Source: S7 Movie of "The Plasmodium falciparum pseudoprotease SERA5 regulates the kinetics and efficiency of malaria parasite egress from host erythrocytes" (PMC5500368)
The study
The authors use rapamycin-induced DiCre recombination to delete SERA5, or SERA4 and SERA5 together, in blood-stage parasites grown in human red blood cells. SERA proteins lie in the vacuole surrounding the parasite. They test whether these proteins have a role in egress, the exit of daughter parasites (merozoites) from the host cell.

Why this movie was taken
It is the control for the double-deletion experiment. Clone floxSERA4/5-B52 has loxP sites flanking SERA4 and SERA5, but was mock-treated at ring stage with 0.1% DMSO, without rapamycin, so both genes should remain intact. Mature schizonts (late multinucleated stage) were held for 4 h in compound 1 (2 µM), a reversible PKG inhibitor that stalls them just before egress, then washed into fresh medium. Single-panel, label-free DIC at 37°C; no fluorescent marker. Imaging began 4.5 min after the first wash; frames about 5 s apart for 25 min. The printed clock counts from the start of imaging. Scale bar 10 µm.

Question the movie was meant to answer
After the inhibitor is removed, what happens to control schizonts and any merozoites, when, and in what manner?

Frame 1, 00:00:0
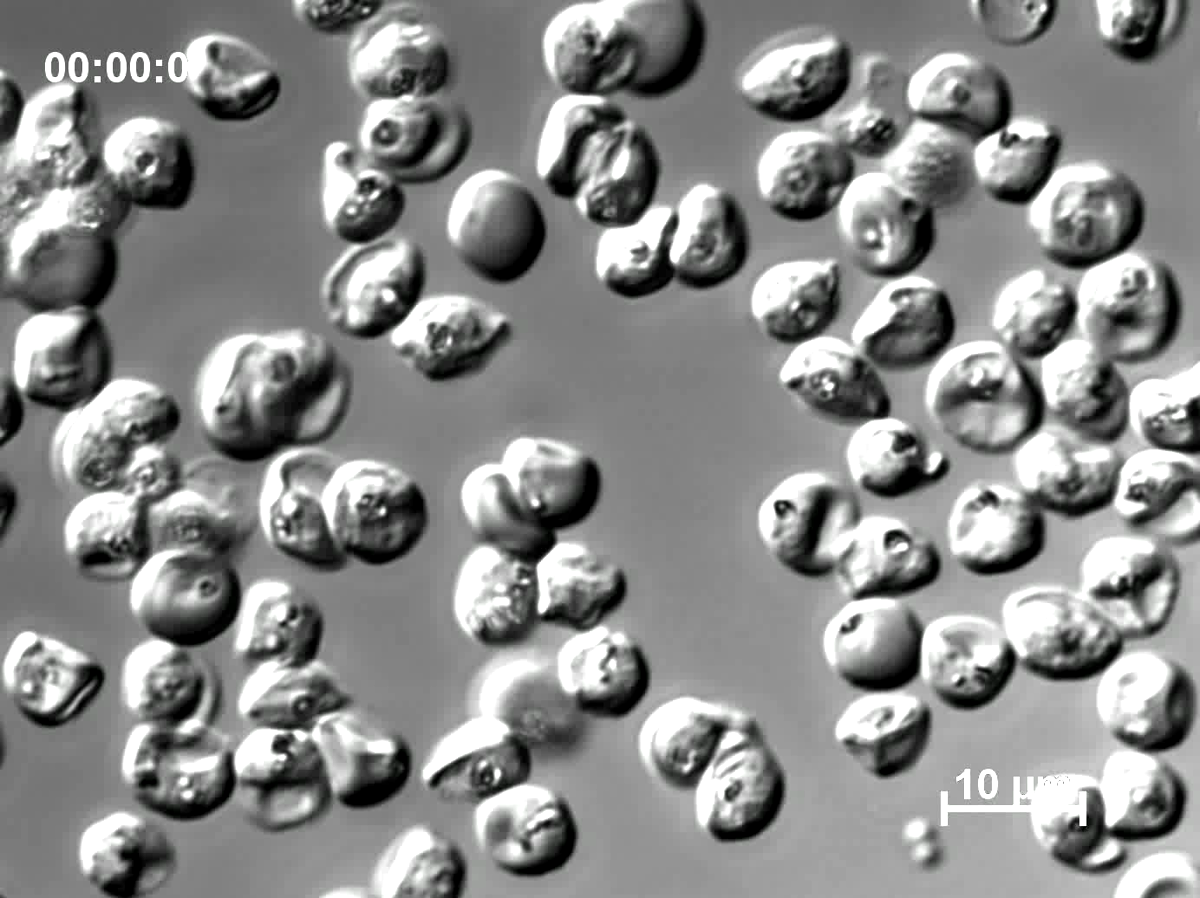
Each infected red cell here is a set of nested compartments: daughter merozoites packed around a residual body of haemozoin, enclosed by the parasitophorous vacuole membrane and then by the host cell's membrane and spectrin skeleton. In wild-type parasites, PKG activation is known to discharge the protease SUB1 into the vacuole, where it cleaves SERA proteins and merozoite surface proteins. The vacuole membrane then breaks down, followed by the host membrane, and the merozoites disperse to invade new cells. Compound 1 holds PKG off, so washing it out should start this sequence nearly synchronously. With SERA4 and SERA5 expected to be intact, these schizonts set the normal timing and manner of release against which the double deletion is judged.

About 4.5 minutes after washout, the population still appears to be before rupture. Most host cells remain closed around a granular parasite mass with a compact, refractile spot, probably haemozoin, and many are angular or lopsided, with the parasite filling one side and host cytoplasm the rest. A few smooth cells are probably uninfected. I see no clear burst of merozoites; the tiny paired bodies lying free could be stray merozoites or debris. DIC cannot show whether PKG and SUB1 are already active, or whether any vacuole membrane has begun to fail.

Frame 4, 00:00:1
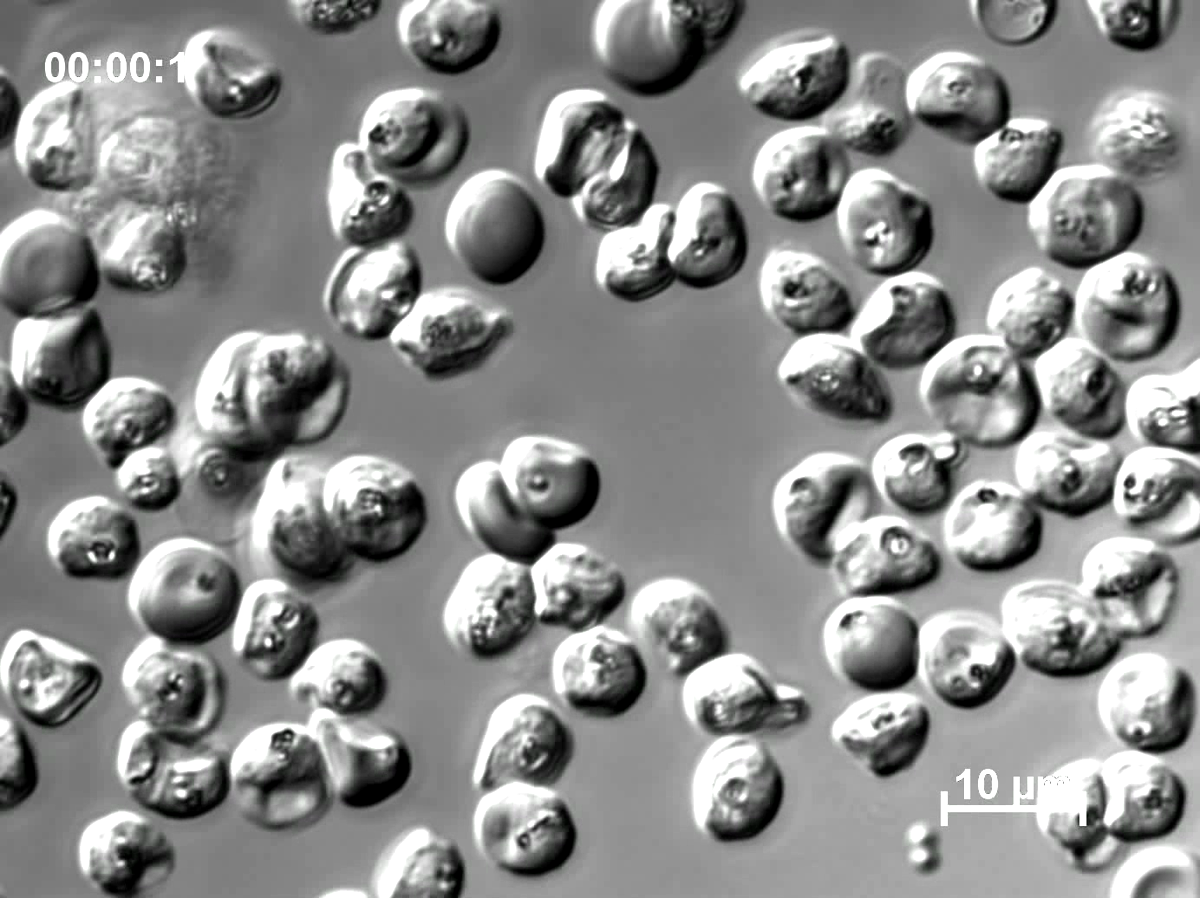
The schizonts still hold their merozoites in: over these roughly 15 s, no host cell visibly ruptures and no new free merozoites appear. That lag fits a pathway that must first restore PKG activity, discharge SUB1 and cleave its targets in the vacuole before either membrane opens, although DIC cannot show how far any cell has got.

The movement is mostly whole infected cells drifting, rolling and settling. Several angular cells now look rounder, but they also moved or turned, so this is probably a new view of a lopsided cell rather than the rounding-up of the vacuole known to precede egress (PMC11731718). Cells that stay put largely keep their folds and flattened sides. The granular haze around the upper-left cluster resembles spilled parasites, but it drifts as one mass above the focal plane; it is too blurred to tell intact schizonts from already lysed material. A blurred, coarsely granular body among the right-hand cells also drifts past its neighbours as a single unit, without scattering.

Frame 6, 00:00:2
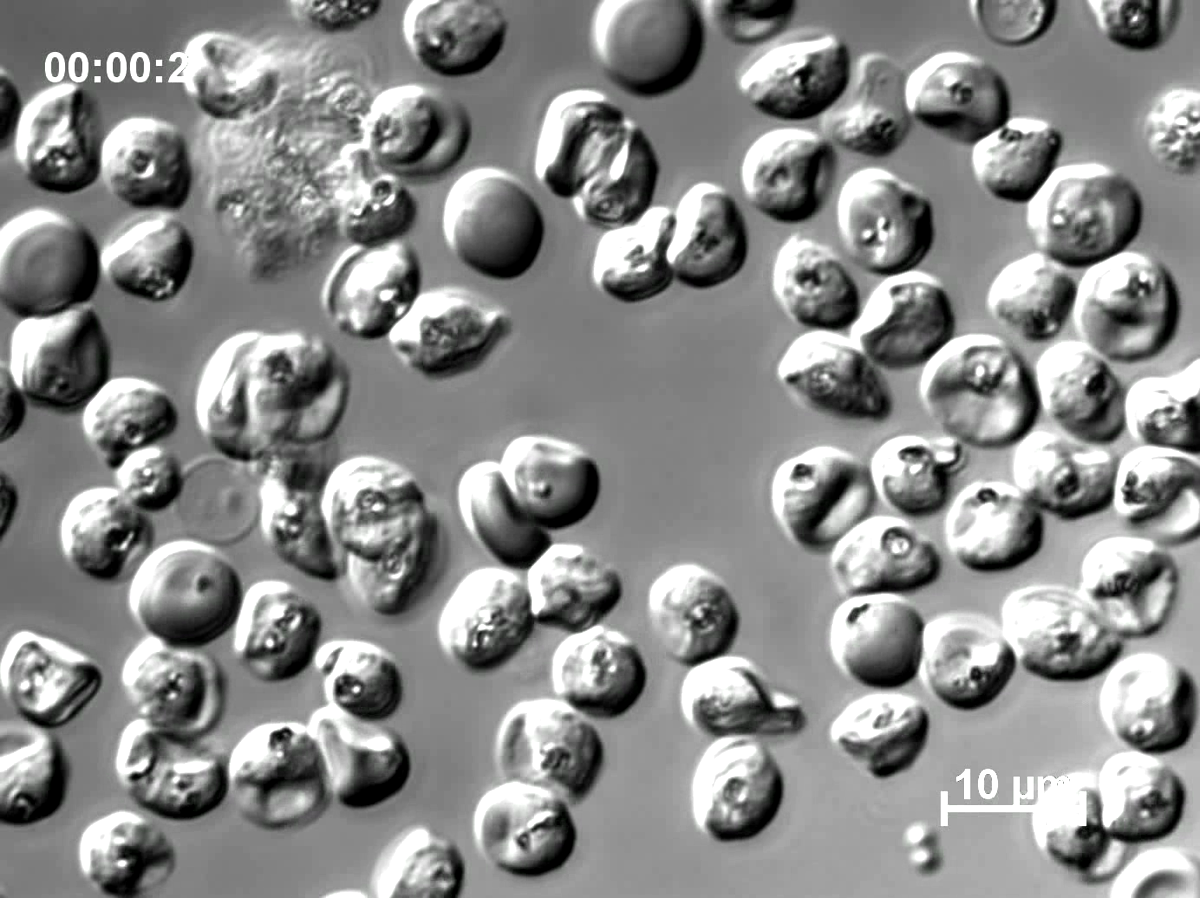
The schizonts still show no egress: over about 10 s no intact host cell opens, so the lag after PKG is released continues. The granular haze drifts as one mass toward the neighbouring cluster, uncovering two closed schizonts beneath it. That rules out a burst from those cells. As it settles toward focus it shows several refractile, pigment-like spots in a loose mesh without clear cell outlines, so it is more likely a clump of already lysed cells or debris than floating intact schizonts.

The granular body that drifted through the right-hand cells comes into focus at the upper right edge as a cluster of grape-like bodies inside a thin, round rim. These look like daughters already loose inside a host cell, so its vacuole membrane had probably failed by the start of imaging.

Among the left-hand cells, a thin, pale ring becomes clear as a small pigmented body moves off it. This is probably a red-cell ghost, which has lost the haemoglobin that gives its neighbours their contrast. Its outline was faintly present before, so it probably lysed earlier, and I see no merozoites leaving it.

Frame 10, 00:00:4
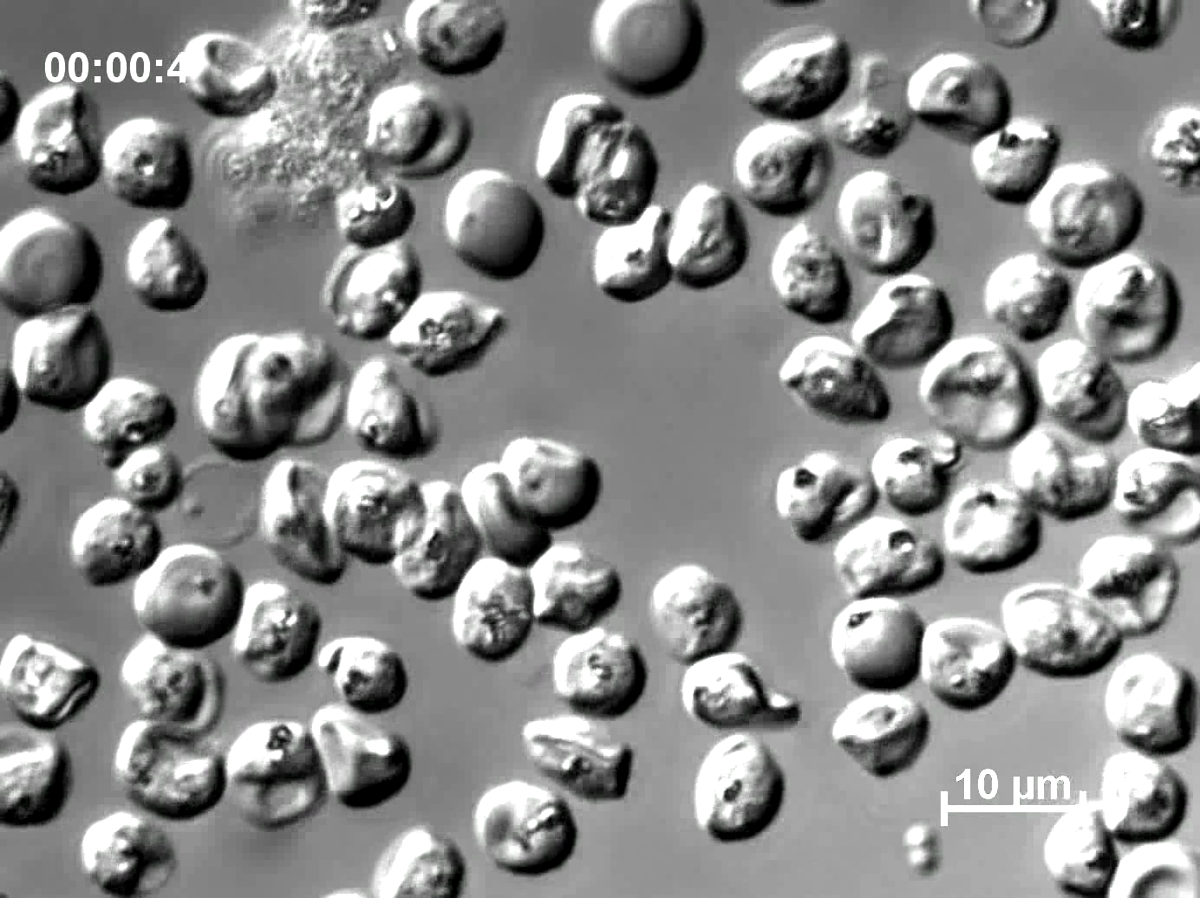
The schizonts remain in the pre-egress lag: over about 20 s no host cell opens and no new free merozoites appear. Several infected cells that lay stacked slide apart and settle as separate, closed bodies, each keeping its pigment spot. One slips out from beside the pale ghost and comes to rest in the open space above. Others tumble from a rounded to an angular or teardrop outline, which supports orientation, not pre-egress rounding, as the cause of the shape changes so far.

The ghost does add something. A small dark body wanders from one side of its interior to the other but stays within the rim. Free, jittery travel like this suggests a dilute interior emptied of haemoglobin, and the body is probably a pigment remnant or a stray particle trapped inside or lying against it.

The granular clump keeps drifting and sharpens into a fine mesh without schizont outlines, which fits aggregated lysed material.

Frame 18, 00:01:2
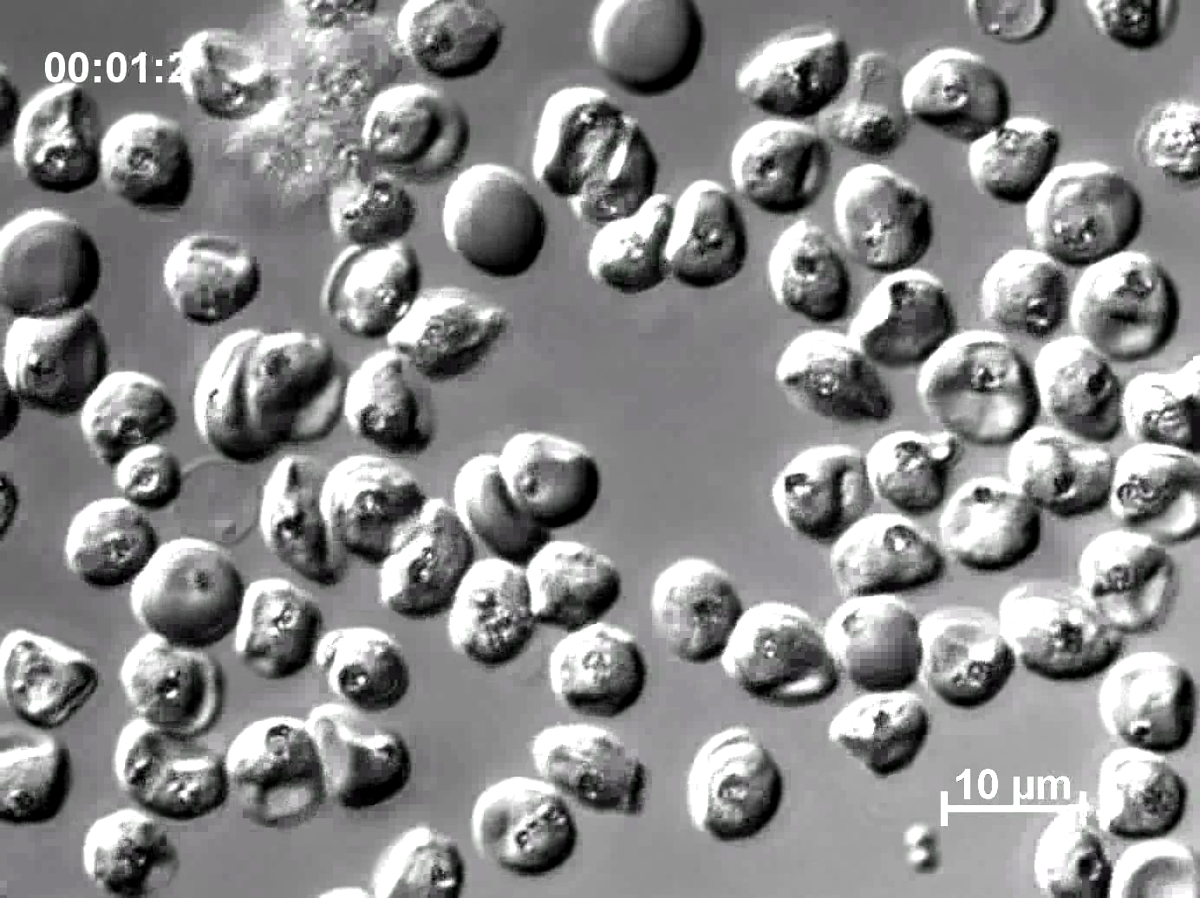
The schizonts remain closed about 6 minutes after washout: over these roughly 40 s no host cell bursts and no new free merozoites appear. If PKG signalling has restarted, its effects have not yet reached a membrane rupture that DIC can reveal.

Two cells that seem to round up are better explained by turning. The schizont with a tail-like projection, below the central open space, rolls through an angular outline, then settles against a smooth, probably uninfected cell, showing its parasite mass beside a crescent of host cytoplasm. Its "tail" was therefore probably the flattened host rim seen edge-on. A teardrop-shaped schizont above the ghost drifts and becomes round within a few frames, again with its contents held together. Host membranes at this stage are evidently still folded and slack around the parasite in many cells.

The small body in the ghost keeps wandering back and forth within the rim, supporting a fluid, haemoglobin-poor interior rather than ongoing egress.

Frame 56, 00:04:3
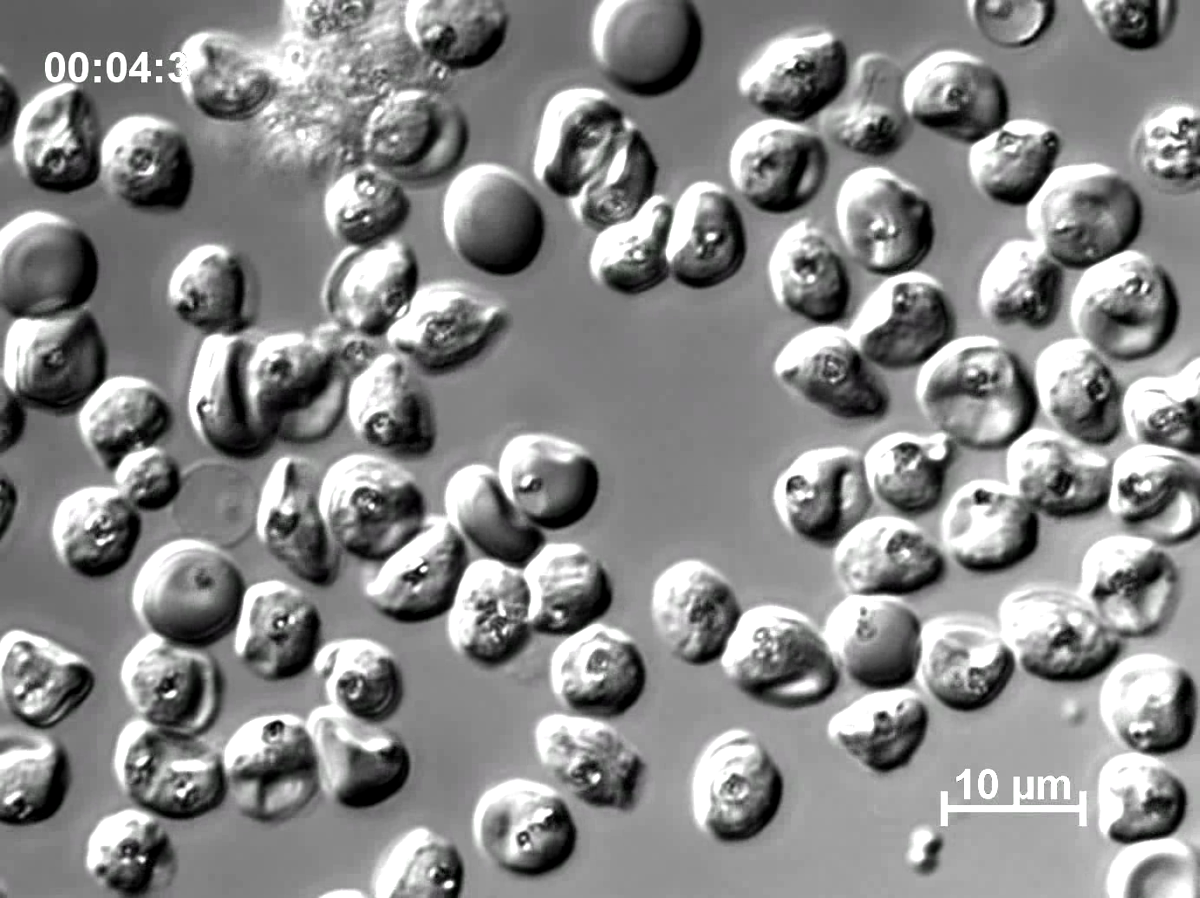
The schizonts are still holding their merozoites about 9 minutes after washout: over these roughly 3 minutes I see no host cell burst and no spray of merozoites. Release from PKG block is therefore not followed at once by rupture, and most host membranes remain folded.

The cell at the upper right edge keeps its separate, grape-like bodies inside a thin, rounded rim, as it did when it first came into focus, so it does not mark new progress. In other work, vacuole rupture shows in DIC as a sudden rise in the visibility of merozoites (PMC8167364) and precedes their release by about 6 minutes on average (PMC11731718). This cell may therefore be paused between the two membranes, or be damaged.

Between the left-hand schizonts, a small granular, pigmented body gradually sharpens while its neighbours stay closed, so it is probably lysed material settling rather than a local egress. A faint free particle at lower right likewise has no visible ruptured source. The bullet shape of the schizont above the stacked cells again reflects turning.

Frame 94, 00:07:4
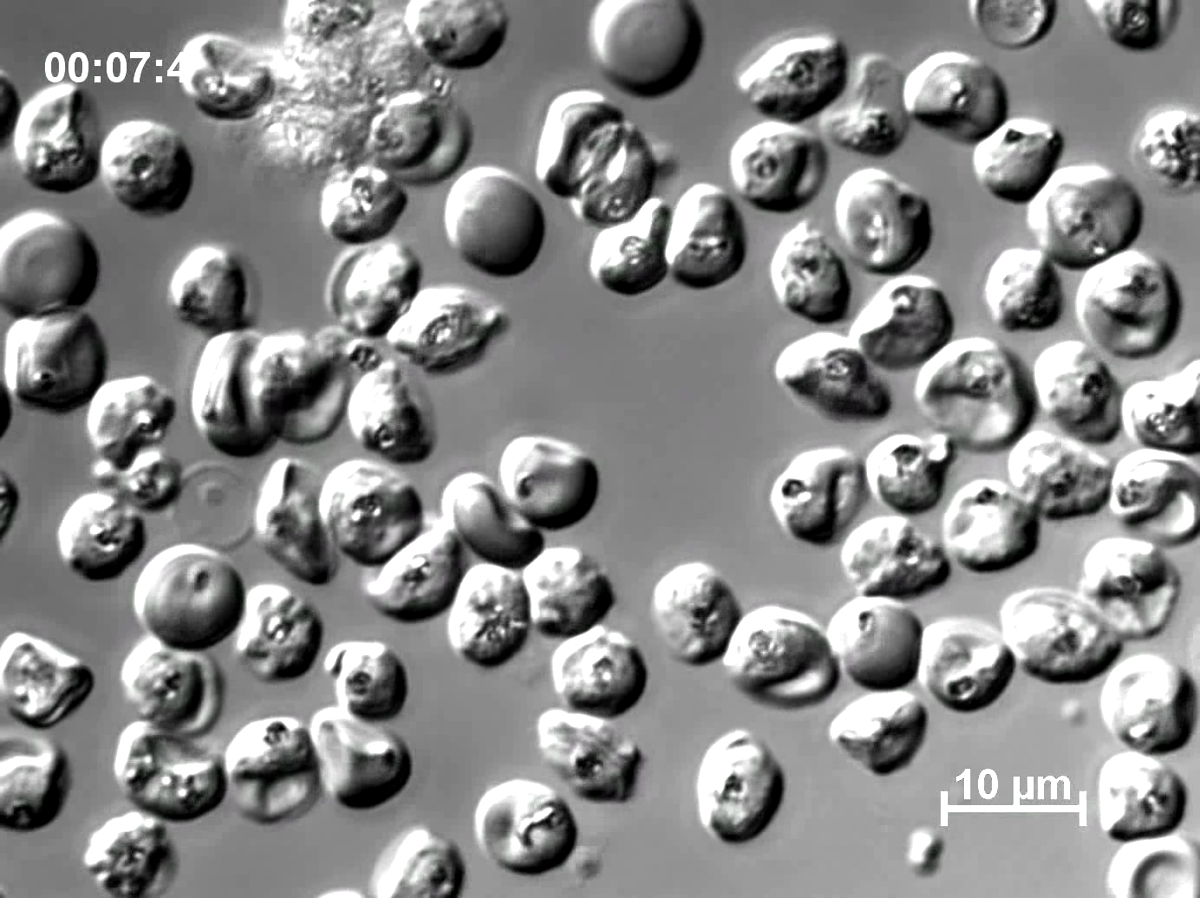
Individual merozoites are becoming distinct inside several schizonts, the first change shared by a number of cells, about 12 minutes after washout. Beneath the stacked pair in the centre, a schizont with parallel surface folds loses them within about a minute, then turns knobbly and stays so. Another above the smooth, probably uninfected cell on the right, and one at the lower left edge, also become knobbly. They change almost in place and at different times, so turning is a weaker explanation than before. In other work, a sudden rise in merozoite visibility in DIC marks vacuole rupture (PMC8167364), so the vacuole membrane has probably failed in these cells, letting the host membrane mould around the daughters; this movie carries no membrane marker to confirm it.

Beside the ghost, a small rounded body puts out a lobe at about clock 6 minutes and then loosens into several lobes with a fragment alongside, but nothing scatters. The grape-like cell at the upper right edge keeps its loose bodies and thin rim. No explosive egress is visible, and most schizonts remain closed.

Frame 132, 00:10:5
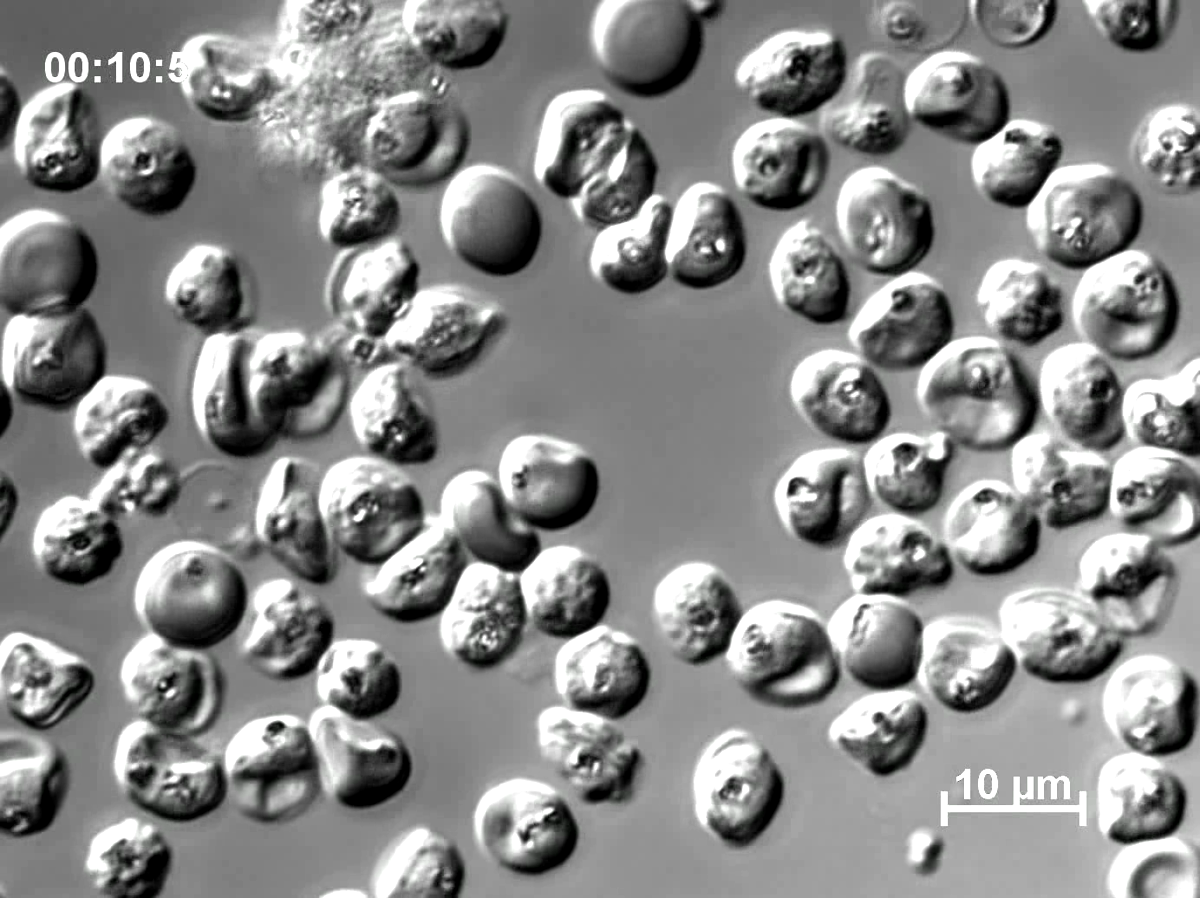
More schizonts are reaching the stage at which individual merozoites show through the host surface, but about 15 minutes after washout none of the full-sized ones has scattered its daughters. A compact schizont in the right-hand group turns lumpy over about a minute and stays so, while the one just below the ghost and another that had a small projection at lower left also become knobbly. This staggered spread favours parasites progressing individually, probably as the vacuole membrane fails and the host membrane slackens around loosened merozoites. Many folded neighbours barely change.

The first opening may be a quiet one: beside the ghost, the small lobed body loses its common outline over about three minutes and resolves into a handful of merozoite-sized bodies around pigment. It is smaller than its neighbours, so it was probably a parasite with few daughters or part of a damaged cell, coming apart without expulsion.

The teardrop-shaped schizont facing the central space rounds up within roughly a minute while staying almost in place. It could be genuine pre-egress rounding, though turning remains possible.

A second pale ghost holding a small body appears at the upper edge. It drifted into view, so it is not evidence of a new rupture.

